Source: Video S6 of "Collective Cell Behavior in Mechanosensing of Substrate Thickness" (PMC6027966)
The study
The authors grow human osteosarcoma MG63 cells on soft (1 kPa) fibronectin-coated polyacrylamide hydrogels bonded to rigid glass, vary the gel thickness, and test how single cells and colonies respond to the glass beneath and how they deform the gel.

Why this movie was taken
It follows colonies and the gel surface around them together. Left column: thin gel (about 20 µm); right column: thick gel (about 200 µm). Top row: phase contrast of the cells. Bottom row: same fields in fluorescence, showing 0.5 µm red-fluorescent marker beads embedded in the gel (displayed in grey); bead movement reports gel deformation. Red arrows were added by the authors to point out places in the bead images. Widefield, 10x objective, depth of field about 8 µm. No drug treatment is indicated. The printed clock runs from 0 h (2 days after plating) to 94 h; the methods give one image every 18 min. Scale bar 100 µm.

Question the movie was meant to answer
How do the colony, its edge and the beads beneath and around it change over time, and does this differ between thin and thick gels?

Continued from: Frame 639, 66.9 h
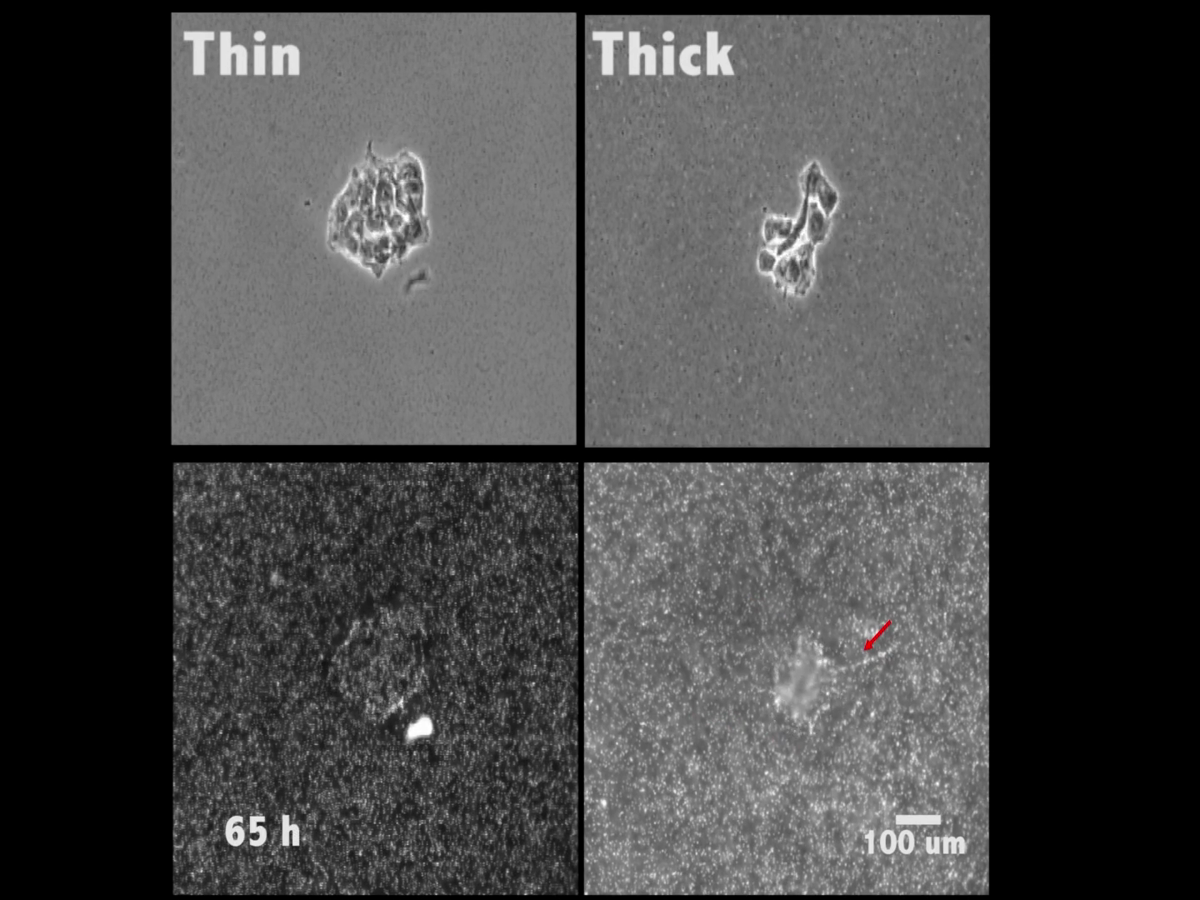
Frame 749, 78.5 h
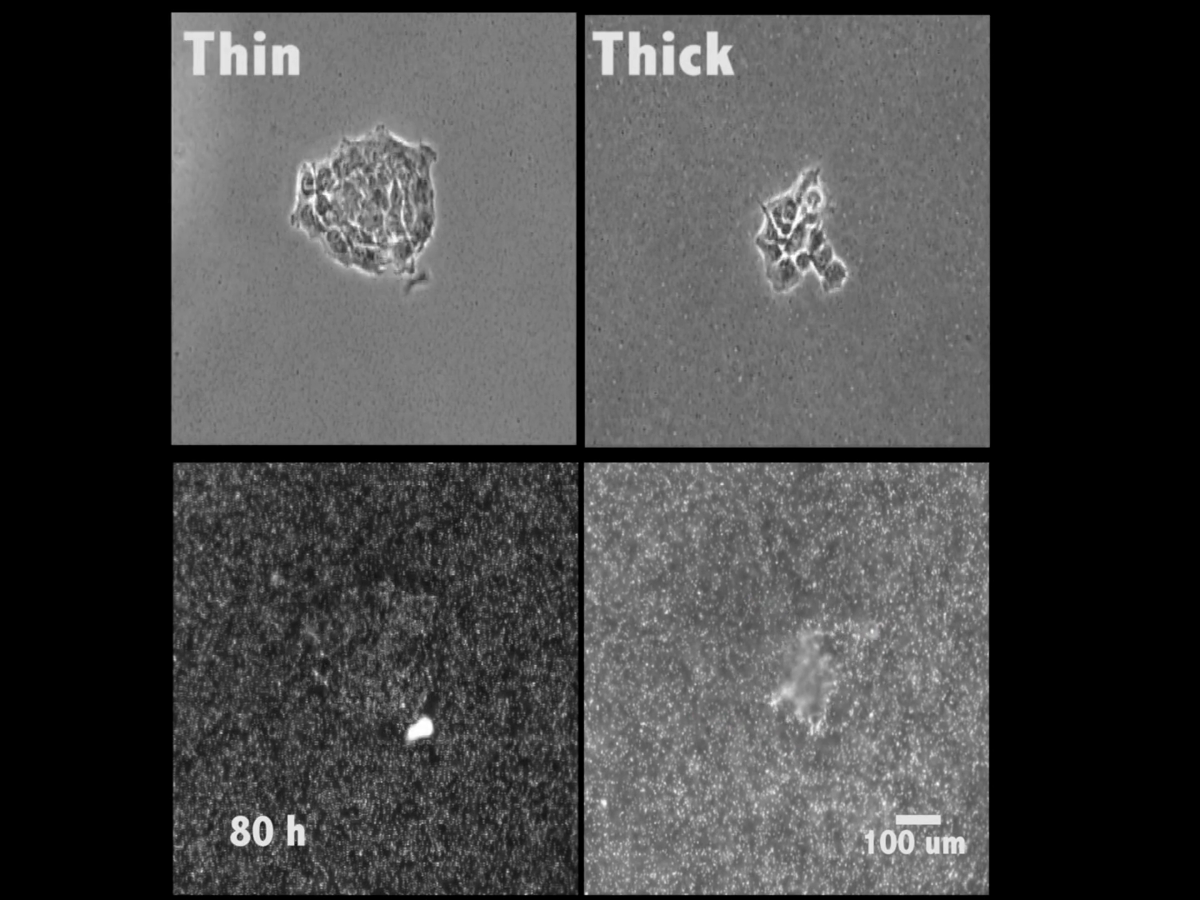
The thin-gel colony is turning protrusions into lasting advance, while the thick-gel colony still mainly reshapes itself. By 80 h on the printed clock, the thin-gel sheet covers roughly 1.7 times its 65 h area. On its flank away from the thick-gel side, a thin process reaches out around 74 h, then cell bodies fill in behind it to form a lobe that persists. Earlier protrusions were drawn back, so cells there probably now keep their fibronectin grip while neighbours follow. More cell bodies are distinguishable, so division probably contributes, though I see none directly.

The thick-gel cells draw into a compact oval, then splay late, opening a notch as one lobe swings outward. The group gains only about a tenth in area.

In the thick-gel bead field the long crease breaks into fragments, but the inward displacement keeps growing and spreads outward. Beads more than 200 µm from the patch have now moved nearly 1 µm, so the pull has redistributed and strengthened, not eased. Beads at the centre blur into haze; the authors report that colonies press depressions into thick gel, which would carry beads out of focus. The thin-gel beads keep moving in around the growing sheet, by about 2 µm within 100 µm of its edge, but hardly at all beyond 200 µm.

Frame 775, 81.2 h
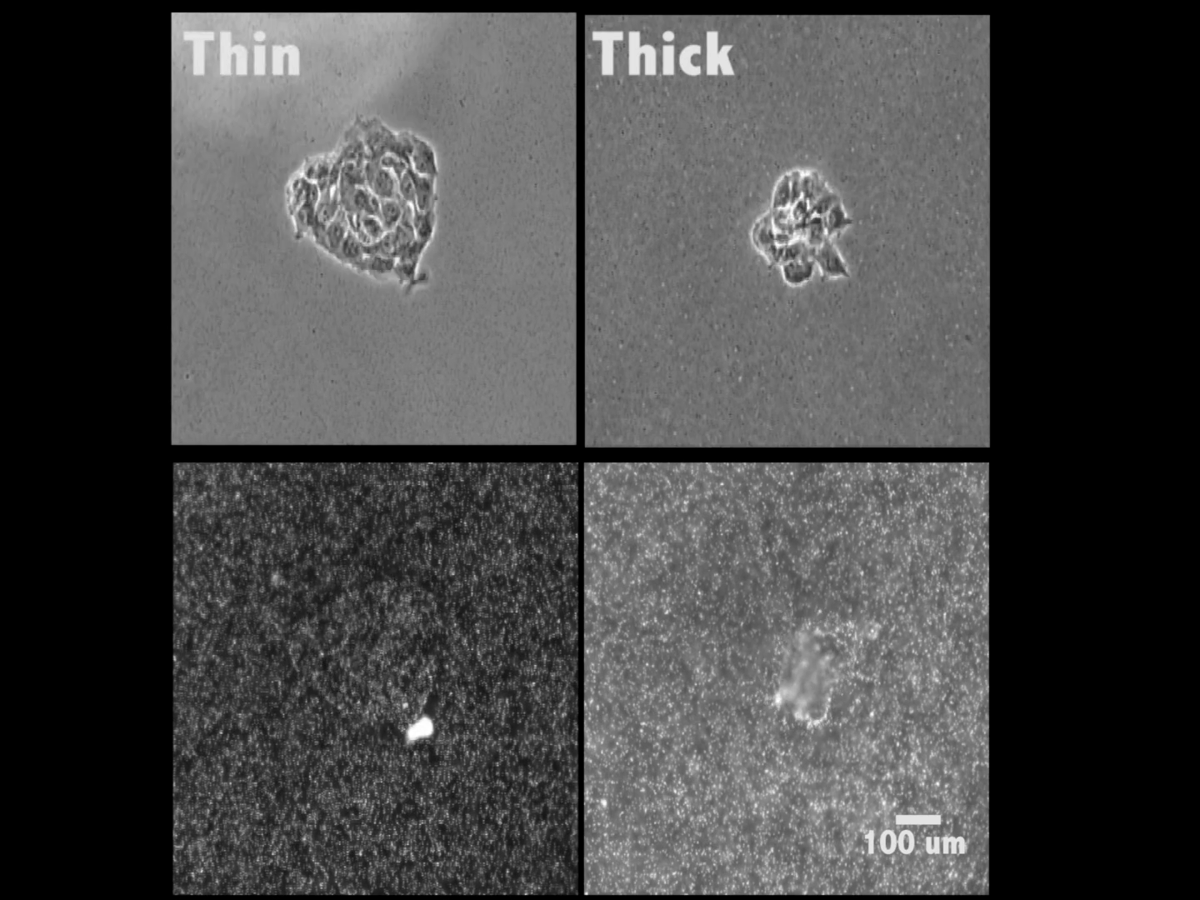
The thin-gel colony is probably growing by division as well as spreading, which supports my earlier suspicion. Within about half an hour of 79 h, one cell near the debris and at least two on the opposite flank round up with bright halos. Within 1 to 2 h they have flattened back into the sheet. This fits mitosis, when cells loosen their grip and stiffen their cortex. A close pair of small bright cells may be daughters, though I cannot resolve a cleavage furrow, and brief rounding without division is possible. Meanwhile, the upper edge fills out between its spikes into a broad lobe, and neighbours stay joined. The inward pull on the surrounding beads hardly changes, so single cells can round up without the colony losing its overall grip.

The thick-gel cells close their notch as the splayed lobe is drawn back, leaving a compact cluster with a few pointed cells. In the thick-gel bead field a curved rim of bright beads sharpens along one side and the surrounding beads move in by up to about another micrometre, so traction there is still gathering the gel. The rim does not match the outline of the cells shown, so I leave it unassigned.

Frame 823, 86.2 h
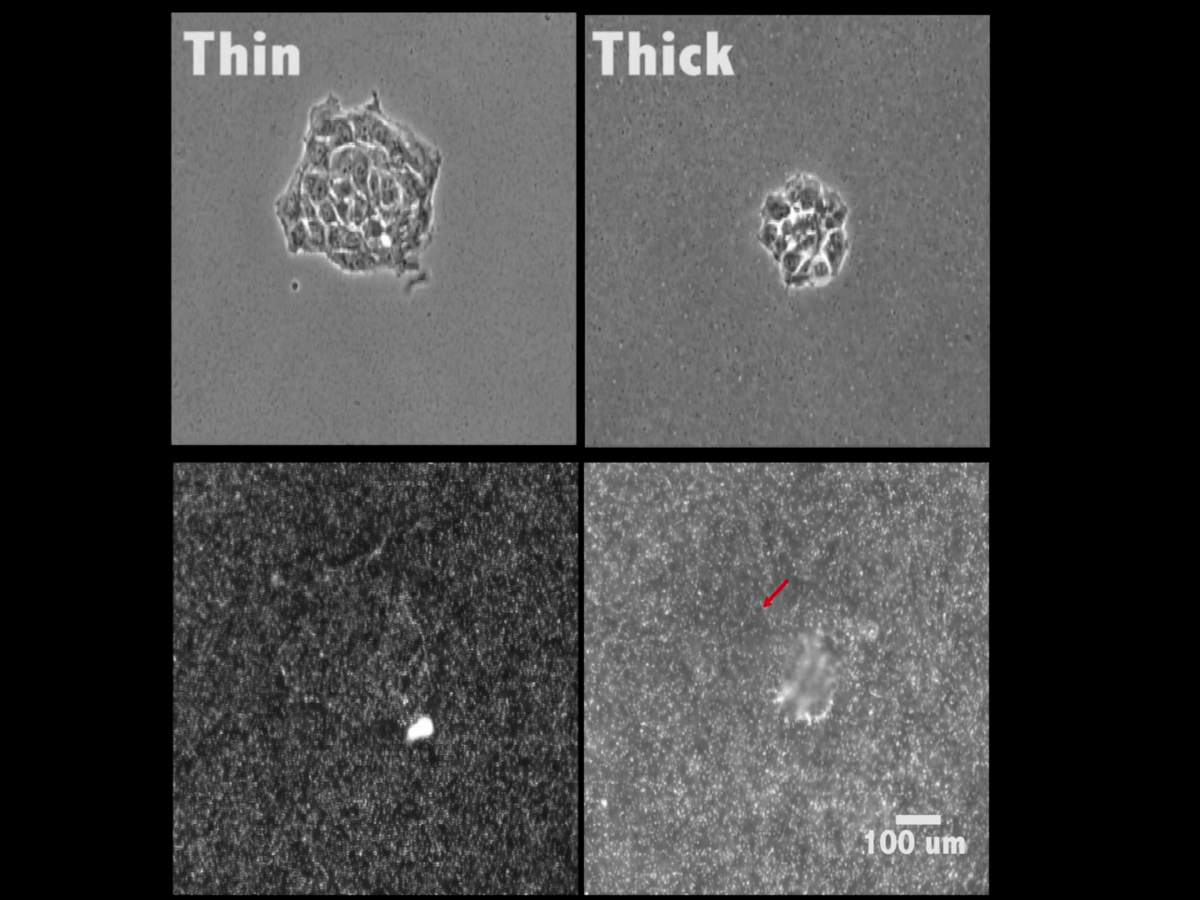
The thin-gel colony now advances by anchoring and filling in, and adds local folds to its steady inward pull on the gel. By about 82 to 83 h, cells along the edge farthest from the debris extend two spikes with a concave edge between them. A broad point follows on the flank toward the thick-gel side by 84.6 h, and the upper front fills in by 86.2 h. Actomyosin is probably tensing the edge between fibronectin grips. Fine bead lines strengthen from about 83-84 h, one along and beyond this advancing edge and another inside the opposite flank. They are probably shallow creases where traction is concentrated; the broader inward displacement around the colony stays near 2-3 µm. Thin and thick gels thus both crease, and differ in how far the surrounding gel is dragged. Brief bright rounding again fits mitosis, without proving it.

The thick-gel cells open into a hook around 83 to 84 h, then close into a rounded cluster without net gain. The thick-gel bead rim becomes streakier without following this opening and closing, while beads farther out keep creeping inward. That steady pull fits poorly with these reshaping cells and better with another colony above those beads.

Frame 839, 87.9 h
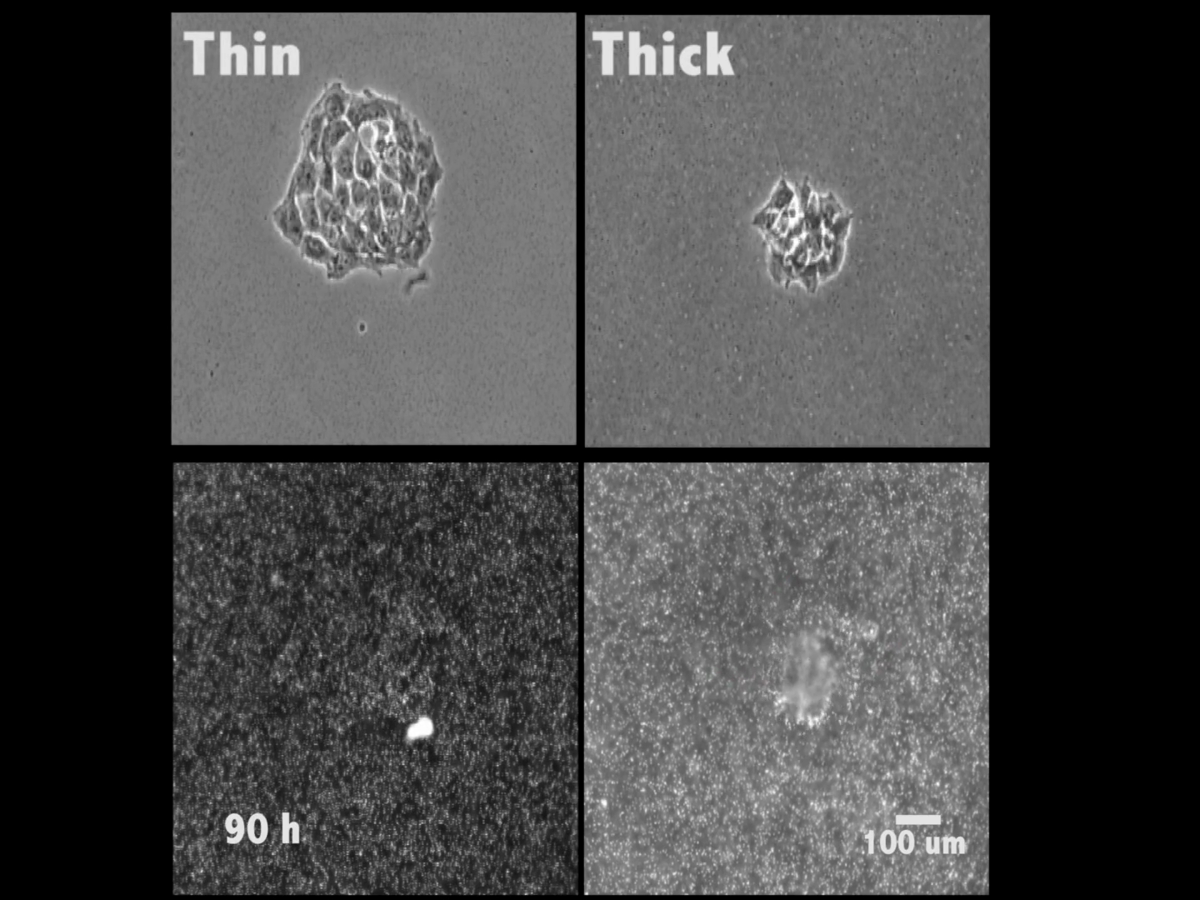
The thin-gel colony is letting go of its gel at one point while its cells keep the ground they gained. Up to 86.6 h the crease beyond its advancing edge ends at the tip of a long spike. By 86.8 h, with the printed clock at 90 h, the spike has collapsed and the crease has dimmed, and little of it remains by 87.9 h. The cell there had probably been holding the fold through its fibronectin grip, and the gel recoiled when adhesion or contraction failed. This suggests that the crease was largely elastic, not permanent damage. The crease along the thick-gel-side flank also fades, although a slight focus change could contribute. The wider inward displacement of 2-3 µm does not relax, so losing these local grips leaves the colony's overall pull intact. The front fills out into a smoother dome and many cell bodies elongate toward it, so the advance does not depend on keeping that spike.

The thick-gel cells turn from a rounded cluster into an angular one with short points, without clear net growth. In the thick-gel bead field the rim persists and the inward displacement is unchanged close in and slightly larger farther out. The disappearance of the authors' arrow therefore does not mean that the pull has gone.

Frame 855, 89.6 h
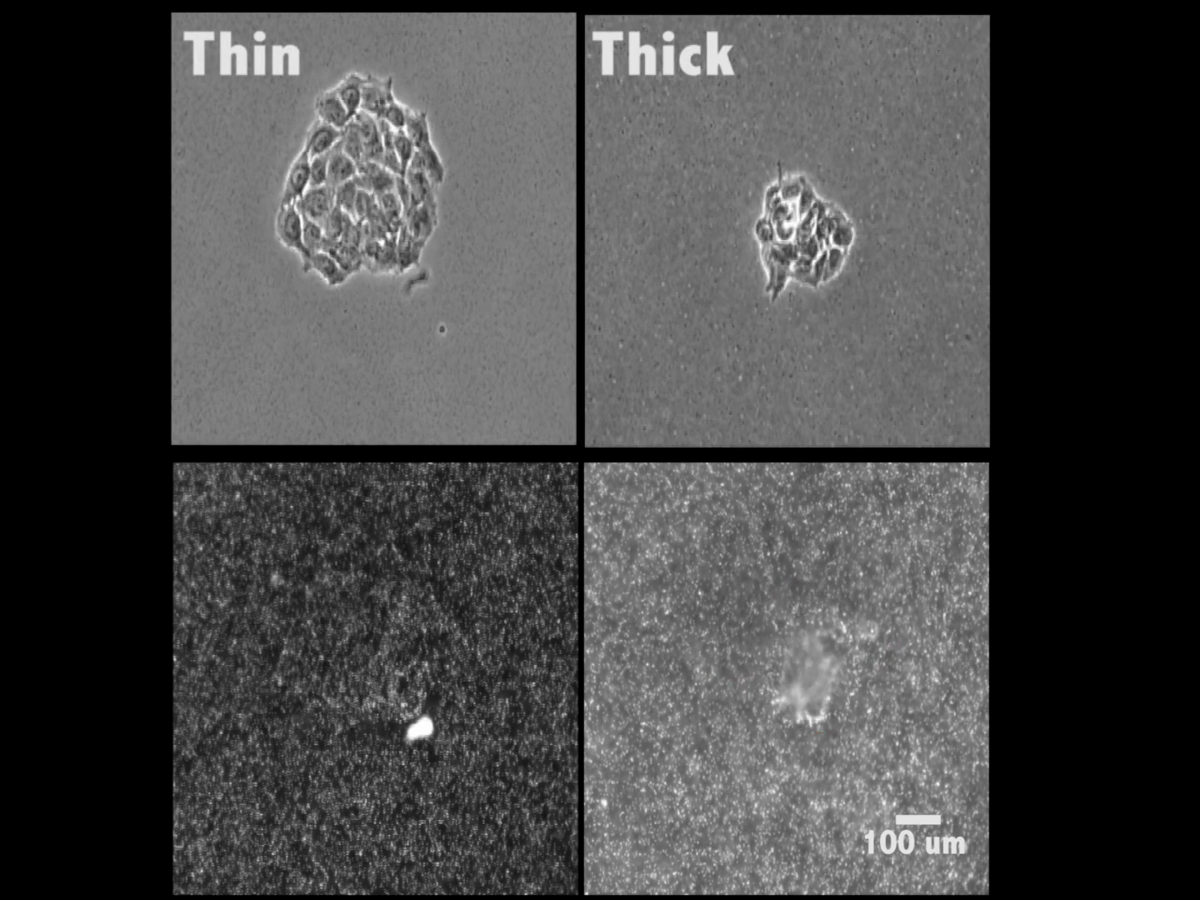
The thin-gel colony is retensioning its gel and then letting part of it go. Soon after 88 h, faint bead lines sharpen along both flanks while beads elsewhere look unchanged. The one on the thick-gel side had faded earlier, so its return favours renewed traction over a focus change. By 89.1 h the opposite flank is drawn straight between the front and a pointed corner, probably as a contractile edge strung between fibronectin grips. By 89.6 h that corner has withdrawn into a rounded edge and both lines are weaker, again fitting elastic recoil as adhesion or contraction fails. The wider inward displacement stays the same, so tension is being traded between edge sites within a steady overall pull. Meanwhile the front narrows and advances roughly 20 µm, so these cells trade ground at one side for reach at another. Beads near the debris form a clearer arc, perhaps another local fold.

The thick-gel cells withdraw their side point but extend a tapered tail and a fine spike, and gain about a tenth in area. The thick-gel bead rim persists and its surroundings stay displaced, but as these beads may belong to another colony I do not link the rim to the new tail.

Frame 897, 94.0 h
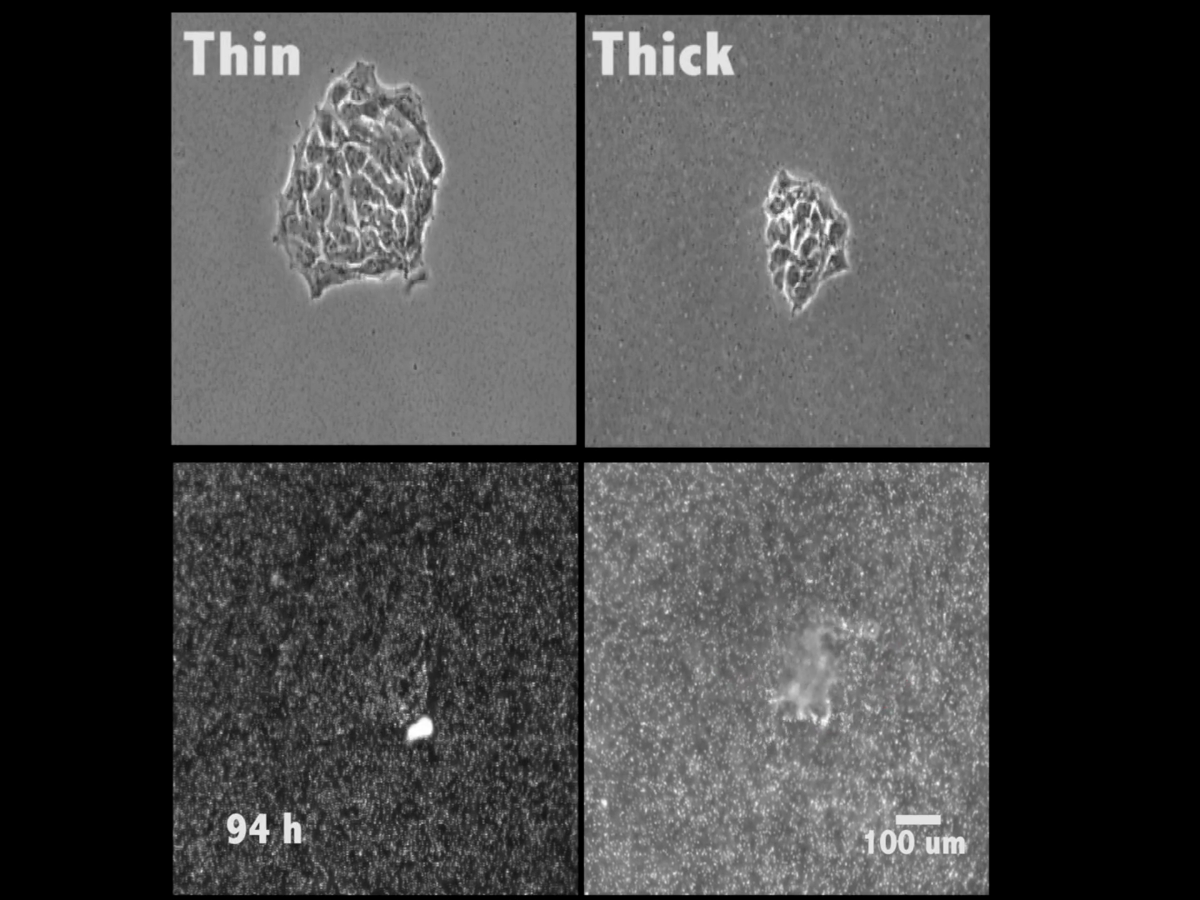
The thin-gel colony ends the movie tensioning its edge between firm grips. After about 92 h, the cells bordering the debris side stretch along the margin, drawing it taut and slightly concave between two pointed corners, one touching the debris. Inside, many cells elongate, probably transmitting tension through their junctions, and the front regains about 20-30 µm. A bright rounded cell there at 90.3 h and another at 93.3 h again fit mitosis. The bead line along the thick-gel-side flank sharpens from about 92 h and lengthens by 94 h, so the gel is probably refolding under pooled pull, as after earlier recoils.

The thick-gel cells withdraw their side bulge and lengthen into a tapered diamond, with little net growth. The thick-gel bead rim does not follow them, again suggesting that these beads lie under a different colony. It should not be read as deformation left behind by these cells.

Beads more than 200 µm from the thick-gel patch have moved in by nearly 2 µm, while those equally far from the thin-gel colony have moved about 0.2 µm. The thin-gel colony now covers almost three times the thick-gel colony's area. Both results fit glass beneath a thin gel limiting its shear and supporting spreading, though one colony each cannot prove it.

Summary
MG63 cells grip fibronectin through integrins and pull with actomyosin, while cell-cell adhesions let a colony pool that pull. How far the gel gives way should influence whether the cells gain a grip or mainly drag the gel.

For about 30 h both colonies stay small and cohesive, extending bulges and spikes and drawing them back, probably through cortical tension. The thick-gel colony breaks out first: from 31 to 43 h it more than doubles in area as separate, flattened, spiky cells, and is then some 40% larger than the thin-gel one. It slows afterward and mostly reshapes. The thin-gel colony speeds up around 40 h, its area doubling about every 17-18 h, and becomes a broad sheet with concave margins between pointed grips. Bright rounded cells suggest division, although no cleavage is resolved.

Beads are drawn inward on both gels. The thick-gel field contracts from about 5-6 h and reaches roughly 9 µm by 53 h. The thin-gel beads first move at about 13 h, recoil at 16-19 h as the colony broadens, and then move in by 2-3 µm near its edge. Local creases come and go on both gels.

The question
The movie answers partly. Final thin-gel area is 2.9 times the thick-gel area, but the lasting divergence comes only after about 65 h. At matched distances the thick gel is displaced several times farther. At 94 h its beads more than 200 µm away have moved nearly 2 µm, against about 0.2 µm on the thin gel. This fits glass limiting shear, and agrees with bone marrow stromal cells, which spread more on thin gels and deform thick ones more (PMC11444768). There is one colony per gel and no relaxed reference image, so displacement is relative to 0 h and is not traction.

A more serious limit concerns pairing. The thick-gel bead recording is the same one shown, about a quarter smaller, beneath a different colony in Video S3, and it fits that colony's outline and growth better. It probably reports a colony on thick gel, but probably not the cells above it here. Similar scale bars at the two enlargements also leave distances uncertain by about a third.

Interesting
1. The thin-gel colony grows mostly on one side. Its edge away from the debris advances about 320 µm; the debris-side edge advances at most about 110 µm. The debris may anchor or block cells, or the direction may be chance. The asymmetry is clear, the cause a guess; compare many colonies with and without placed obstacles.

2. The thin-gel colony's bright bead patch dims when nearby beads recoil at 16-19 h and returns as they are drawn in again by 25 h. It is therefore probably beads gathered by contraction, and the gel was probably already contracted at 0 h. Moderately sure; inhibit myosin and image the relaxed gel.

3. The thick-gel colony spreads before the thin-gel one, so a soft, deep gel does not simply forbid spreading. Its cells may lack lasting anchorage or simply differ in number. The order is clear, the cause a guess; seed colonies of set sizes on both thicknesses, and block division in some.

